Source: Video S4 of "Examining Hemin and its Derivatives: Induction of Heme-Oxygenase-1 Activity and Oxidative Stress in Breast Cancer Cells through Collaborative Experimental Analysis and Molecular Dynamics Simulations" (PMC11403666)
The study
The authors compare hemin (an iron porphyrin) with two conjugates, hemin-tyrosine (H-Tyros) and hemin-styrene (H-Styr), in MDA-MB-231 triple-negative human breast cancer cells, looking at migration, heme oxygenase-1, apoptosis markers, mitochondrial function and reactive oxygen species.

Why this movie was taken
It is one of a set of gap ("scratch") assays, with untreated cells and each compound at 4 or 8 µM. Cells were seeded in a silicone insert, which was removed after 24 h to leave a cell-free gap; they were then treated in serum-free medium, here with 4 µM H-Styr. Single panel, greyscale IncuCyte images, no fluorescent marker described. One image per hour; printed clock from 0 h to 23 h. Field 2.75 x 2.44 mm; scale bar 800 µm.

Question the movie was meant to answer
How do the cells and the area of the gap behave over about a day in the presence of this compound?

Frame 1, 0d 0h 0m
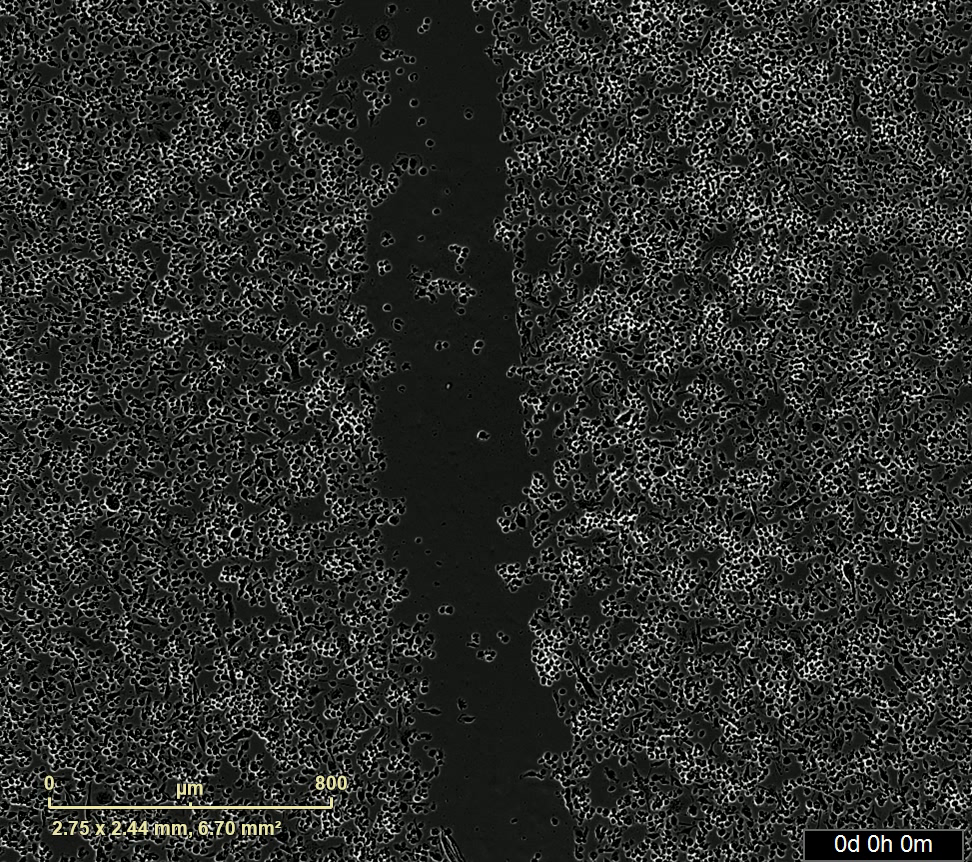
These are MDA-MB-231 cells, a triple-negative breast cancer line that, from other work, is mesenchymal: cells tend to be spindle-shaped, hold weakly to their neighbours and migrate largely as individuals. Each cell moves by pushing out an actin-driven protrusion, gripping the substrate through integrins and contracting its rear. Removing the insert gives cells at the margins free space to enter, and serum-free medium should limit proliferation, so closure would mainly report motility, provided the cells stay alive and attached. H-Styr, probably the compound here at 4 µM, carries an iron porphyrin that could influence heme oxygenase-1, redox balance and mitochondria; this unlabelled movie can show only the resulting shape, attachment and movement.

At time zero the two populations face each other across an open gap roughly 400 µm wide in its middle stretch but only about 280 µm wide at its narrowest point lower down, with ragged margins and a few stray cells or small clusters inside it. The populations are dense but not a continuous sheet: bare patches remain, and most cells are compact and rounded, often clustered, with only scattered elongated cells. This suggests many are poorly spread, perhaps from crowding, incomplete attachment or the handling and medium change. Untreated cells in the same set of movies start just as rounded and patchy, so the compound is not needed to explain it. Rounding alone does not show death, and no migration can be judged yet.

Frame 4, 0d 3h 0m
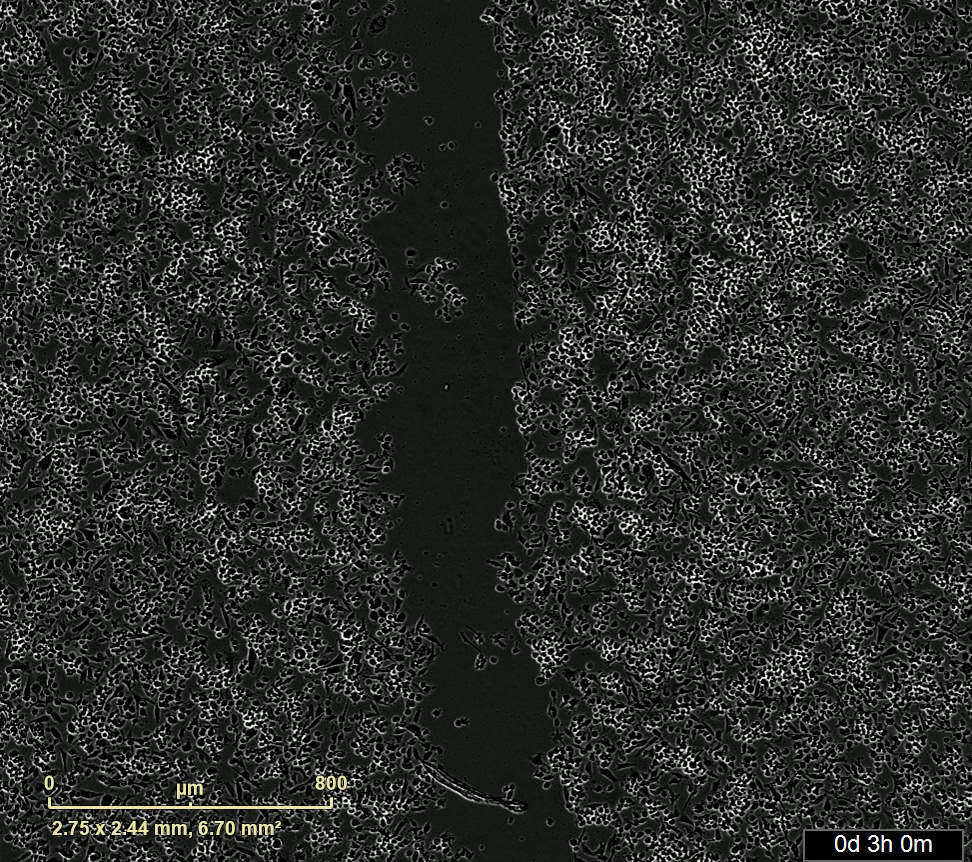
The cells are beginning to spread and polarise, but this has not yet become clear advance into the gap. Through both populations, more cells are flat and spindle-shaped by 3 h, lying in and around the bare patches, while many others remain compact and clustered. This change builds gradually from 1 h and is probably actin-driven spreading as integrin adhesions strengthen, the step that normally precedes crawling. It favours recovery from handling as one cause of the early rounding, although persistent rounding could still include a compound effect.

The margins rearrange locally; the left one edges in by about 20 µm along the middle stretch, yet averaged over its length the gap remains about as wide as at the start. Inside it, the central group of cells regroups into a tighter cluster, showing that cells can move or pull on one another there. Several isolated round cells are no longer where they were; loosely attached cells may have drifted off, so their loss does not demonstrate death or migration. Untreated cells show the same three-hour lag, so it need not come from H-Styr.

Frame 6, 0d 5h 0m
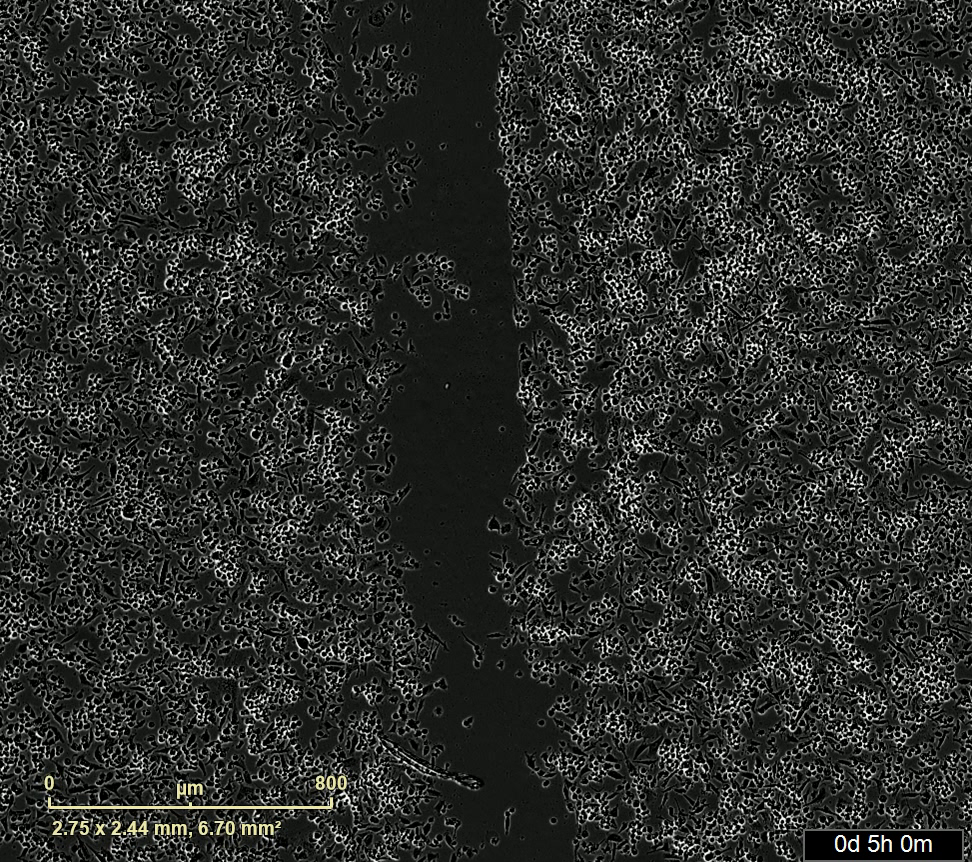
The cells are moving, but their movement mostly rearranges the populations instead of carrying the margins forward. Between 3 and 5 h, bare patches open in some places and fill in others, with more spindle-shaped cells lying in and around them beside persistent clumps of compact cells. This fits local crawling and pulling between weakly attached neighbours, probably with little shared direction; shifting of loosely attached round cells could contribute, since hourly images do not let most individuals be followed.

A few cells project or sit just beyond the margins, including a small pair beside the right-hand population, but the gap is still nearly as wide. The group inside it loosens, and scattered cells now lie between it and the left margin, so its earlier tightening was not lasting compaction. In other work, single MDA-MB-231 cells in serum move at a median of about 0.57 µm per minute, or 34 µm per hour, and often swap places abruptly with their neighbours (PMC4049640), so the cells could cover this ground many times over if they kept one direction. Limited persistence, incomplete spreading and serum deprivation are all plausible limits; untreated cells in serum-free medium gain little over these hours too, so H-Styr is not required.

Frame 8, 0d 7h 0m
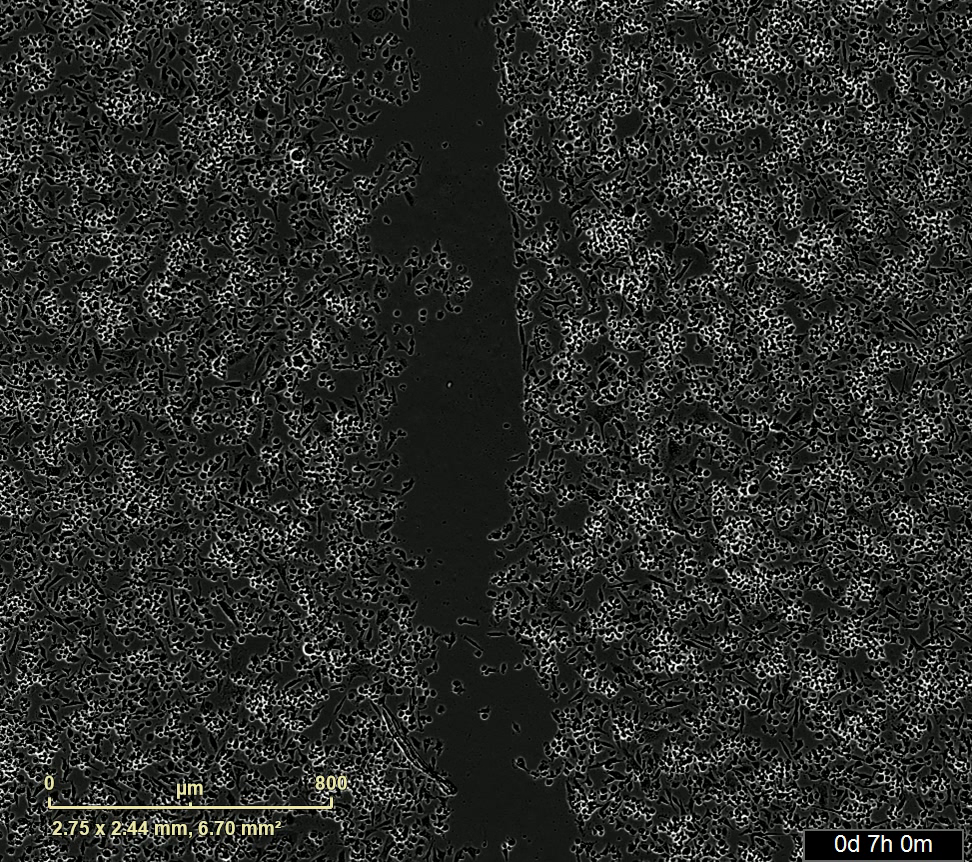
A slow, uneven advance into the gap is now clear, and it comes from both sides in different places. Near the top the left margin edges in by roughly 20 µm between 5 and 7 h. The right-hand population gains more ground lower down, where compact cells fill in beside the narrowest part and carry its edge roughly 30–60 µm forward. Spindle-shaped cells lie between the two margins there. The group within the gap stays loose and scattered, more like separate crawling cells than a cohesive sheet.

The upper right-hand margin holds its position almost unchanged, and thin, elongated cells lie along it, as a few did from the start. These cells may be following a physical or adhesive boundary left by the insert, since cells often align along such edges; that would slow entry without any drug effect, and untreated cells line up along their margins in the same way.

Behind the margins, compact clumps keep rearranging among spindle-shaped cells, so much of the motility still goes into local reshuffling. A few large, bright rounded cells could be dividing or loosening their attachment. There is no widespread detachment, which argues against rapid gross toxicity but does not exclude slower migration caused by H-Styr.

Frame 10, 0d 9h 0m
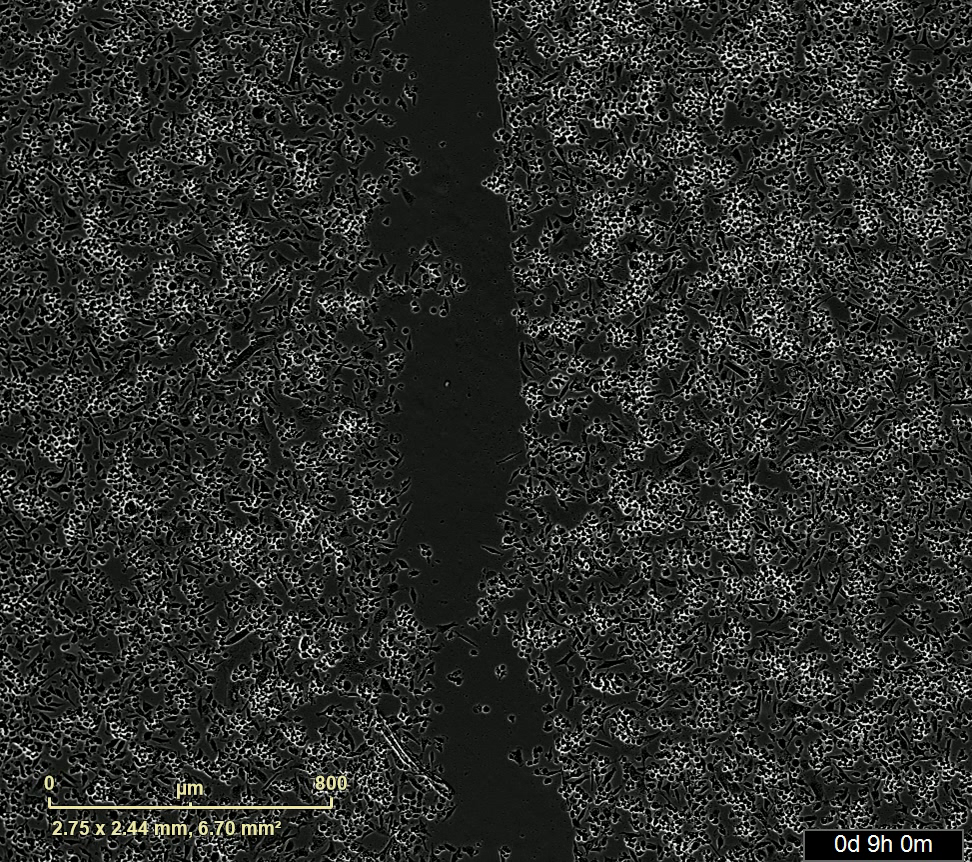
The cells keep entering the gap slowly and unevenly, with the right-hand population still ahead in the lower half. Between 7 and 9 h its compact group beside the narrowest part moves another 20–40 µm forward, while the left margin of the wide middle stretch gains only about 10 µm. A small cluster also bulges roughly 40–50 µm past the upper right-hand margin, building from 8 h. At the narrowest part a few elongated cells lie almost end to end between the two sides, so single cells can grip this substrate well.

Behind the margins, clumps and bare patches change from hour to hour, and more dark, spindle-shaped cells appear among the clumps. Cells are therefore still spreading and polarising, but probably in many directions, which would explain why cells able to crawl tens of micrometres per hour carry the middle margin forward at only about 5. The rounded cells isolated in the gap remain attached yet shift little, perhaps because they are poorly spread.

One large, bright, rounded body persists near the lower left margin, making brief mitotic rounding less likely there. Untreated cells close at a similarly slow pace over these hours, so slow entry is no sign of H-Styr action.

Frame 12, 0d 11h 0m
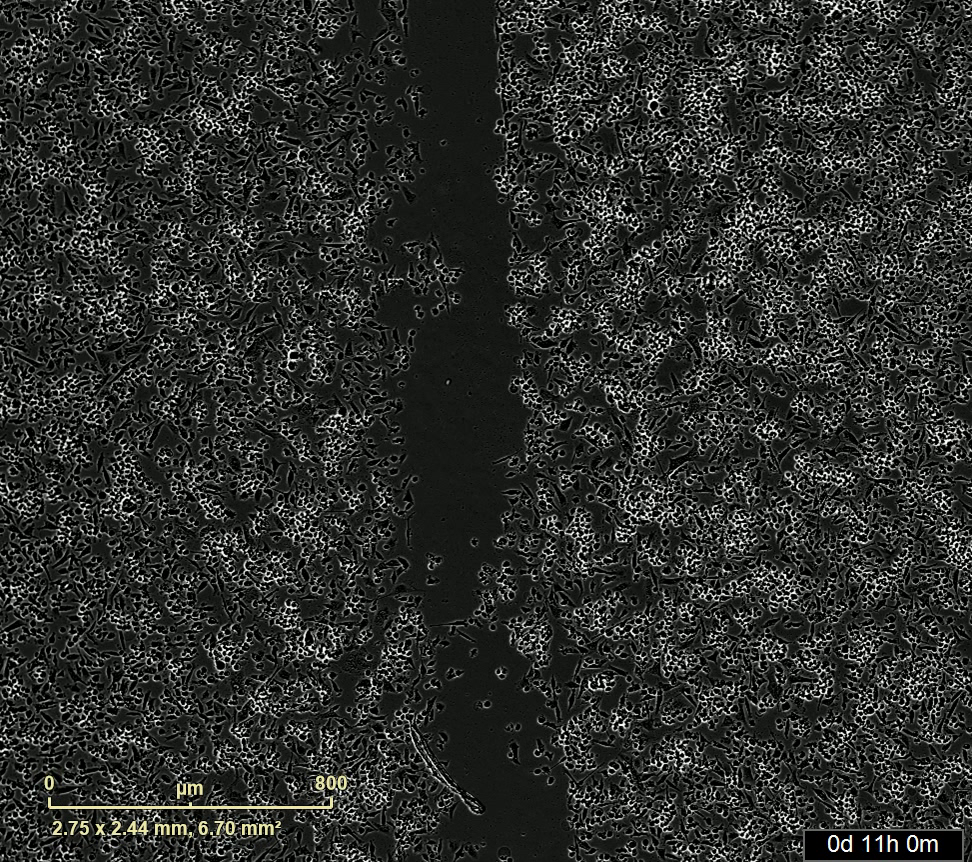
The cells keep advancing into the gap without a pause, although not where the most eye-catching group was. Between 9 and 11 h the cover of cells over the original gap rises from about 20% to 24%, as fast as in any earlier two hours. Most of the gain is in the lower half, where single cells and small groups settle just ahead of the left margin, and elongated cells line up into a thin chain reaching nearly from one side to the other. The wide middle stretch narrows by only about 10 µm.

The small cluster that bulged past the upper right-hand margin at 9 h flattens and draws back about 30 µm by 10 h and then stays there as a blunt clump, so most of that gain did not last; the cells probably failed to hold new adhesions, or neighbours pulled them back.

The middle right-hand margin now carries compact clumps with bare patches behind them. Farther down, one clump separates from the cells behind it without moving clearly forward. Cells there seem to hold each other at least as strongly as the substrate, so contraction may gather them into clumps instead of drawing them into the gap.

The group inside the gap now includes more elongated cells, so some of its cells have spread and polarised, yet the group hardly travels. Persistent attachment and shape change still argue against gross toxicity.

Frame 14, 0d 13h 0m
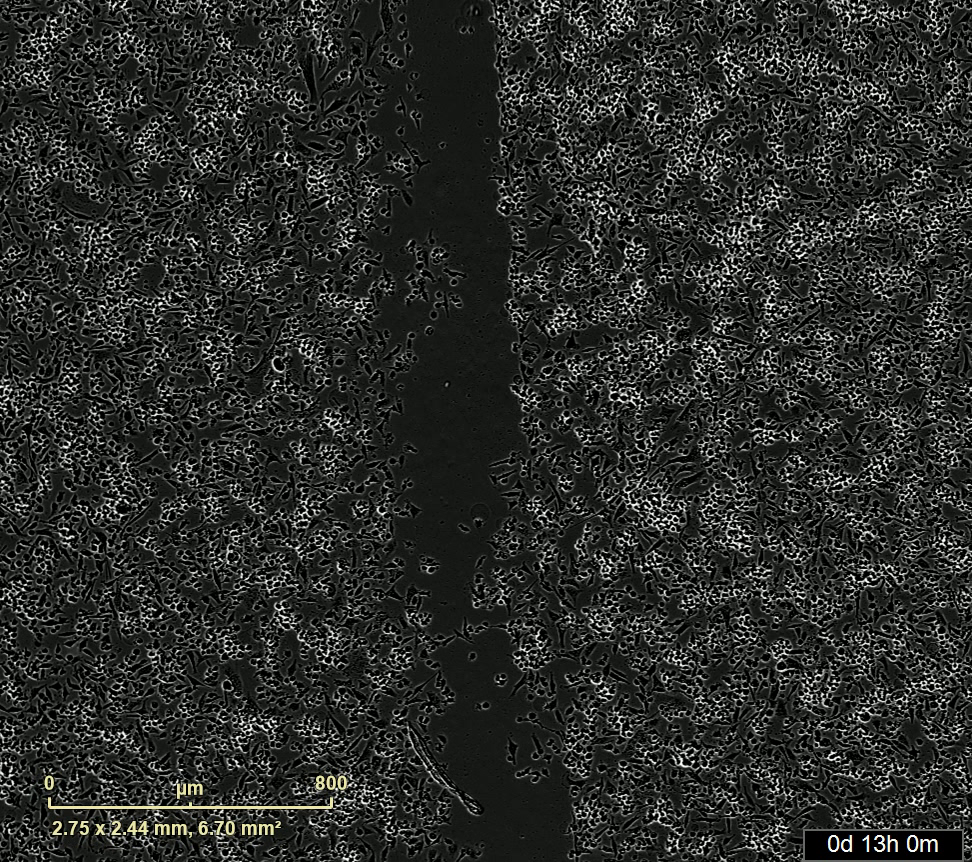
The cells are still entering the gap, but more slowly: from 11 to 13 h the wide middle stretch narrows by about 10 µm, and cell cover over the original gap rises only from about 24% to 25%. The right-hand margin becomes straighter, with its upper and middle clumps now lying more nearly flush in a long, even edge and bare patches opening just behind it. Cells that leave those patches open yet do not cross the edge are not short of room, which strengthens the idea of an adhesive or physical boundary left by the insert. Untreated cells also settle into straight margins by this time, so the edge does not depend on H-Styr.

The group inside the gap has more angular, branched cells and is more clearly separated from the left margin, but it barely travels. The middle left margin is level or only slightly further in. At the narrowest part, the thin chain of elongated cells persists in a rearranged form and nearly links the two sides, so individual cells can occupy this substrate.

Large, fan-like groups of elongated cells appear behind the upper left margin, showing that spreading continues without widespread detachment.

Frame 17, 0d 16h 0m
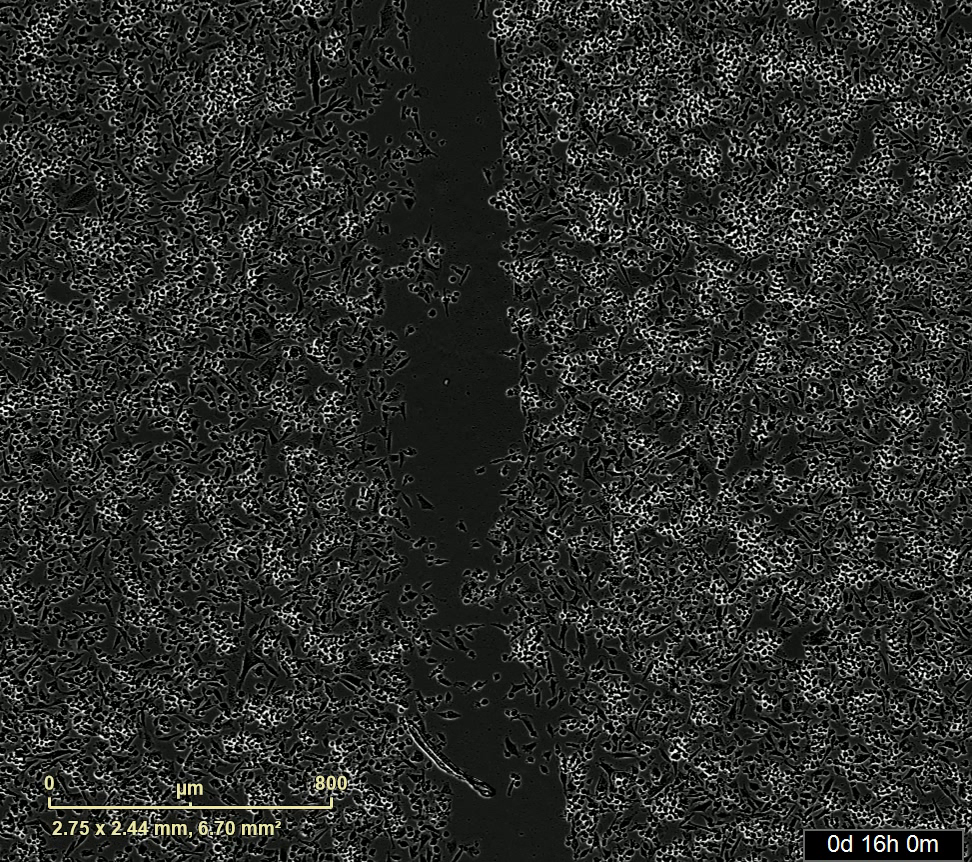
The cells now enter the gap mainly as individuals, and mostly in its lower half, while the margins of the wide middle stretch stay almost where they were. Small angular and spindle-shaped cells become more numerous between the two sides, around and below the thin cellular bridge, which persists to 16 h; only beside that bridge does the right-hand margin itself gain roughly 20–30 µm. This fits mesenchymal-style crawling by cells that have left their neighbours, probably supplied by both margins, although hourly images do not show where each one came from.

The group inside the gap still barely travels, but cells now lie between it and the left margin, so the separation noted at 13 h did not last. Along the middle of the left margin, long thin cells line up parallel to the edge, as on the right, supporting a boundary left by the insert on both sides.

Behind the margins, compact clumps loosen among more spindle-shaped cells. Spreading therefore continues at 16 h without mass detachment. Untreated margins also creep by only a few micrometres per hour at this stage, so the slowing is shared and not evidence of an H-Styr effect.

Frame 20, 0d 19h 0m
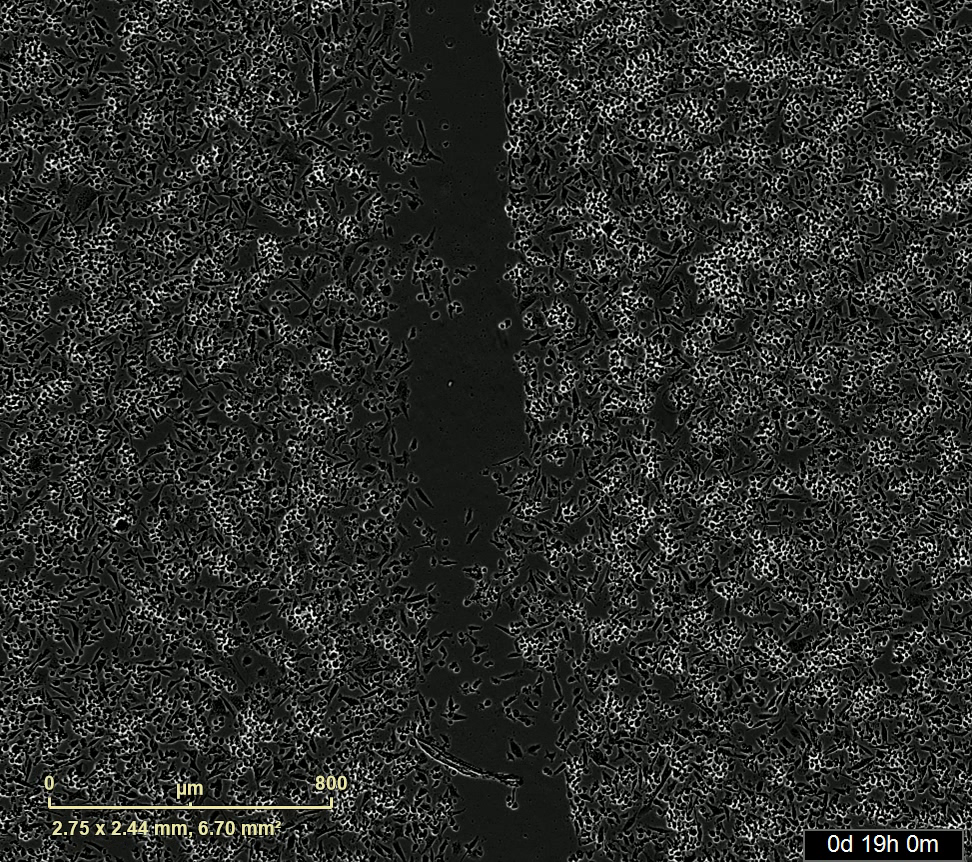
Entry into the gap is now levelling off: cell cover over the original gap stays near 28% from 16 to 19 h, so most of the movement there is by cells already inside changing places. The wide middle stretch is still roughly 320 µm across, much as at 16 h. In the lower half, the thin bridge no longer reads as a continuous chain. Separate angular and spindle-shaped cells occupy that region instead, so its contacts were probably temporary and did not guide a collective advance.

Both middle margins are now strikingly straight, with elongated cells lying parallel to the left one, which further supports a residual insert boundary. A few cells do project across, including a long, branched cell at the upper left margin and a thin one from the right, so any such barrier is incomplete.

Inside the right-hand population, compact cells form a tight clump by 18 h that persists at 19 h, beside spindle-shaped cells and shifting bare patches. Local pulling and crawling therefore continue without mass detachment. Straight margins and slow late closure are also seen in the untreated cells, so neither points to H-Styr.

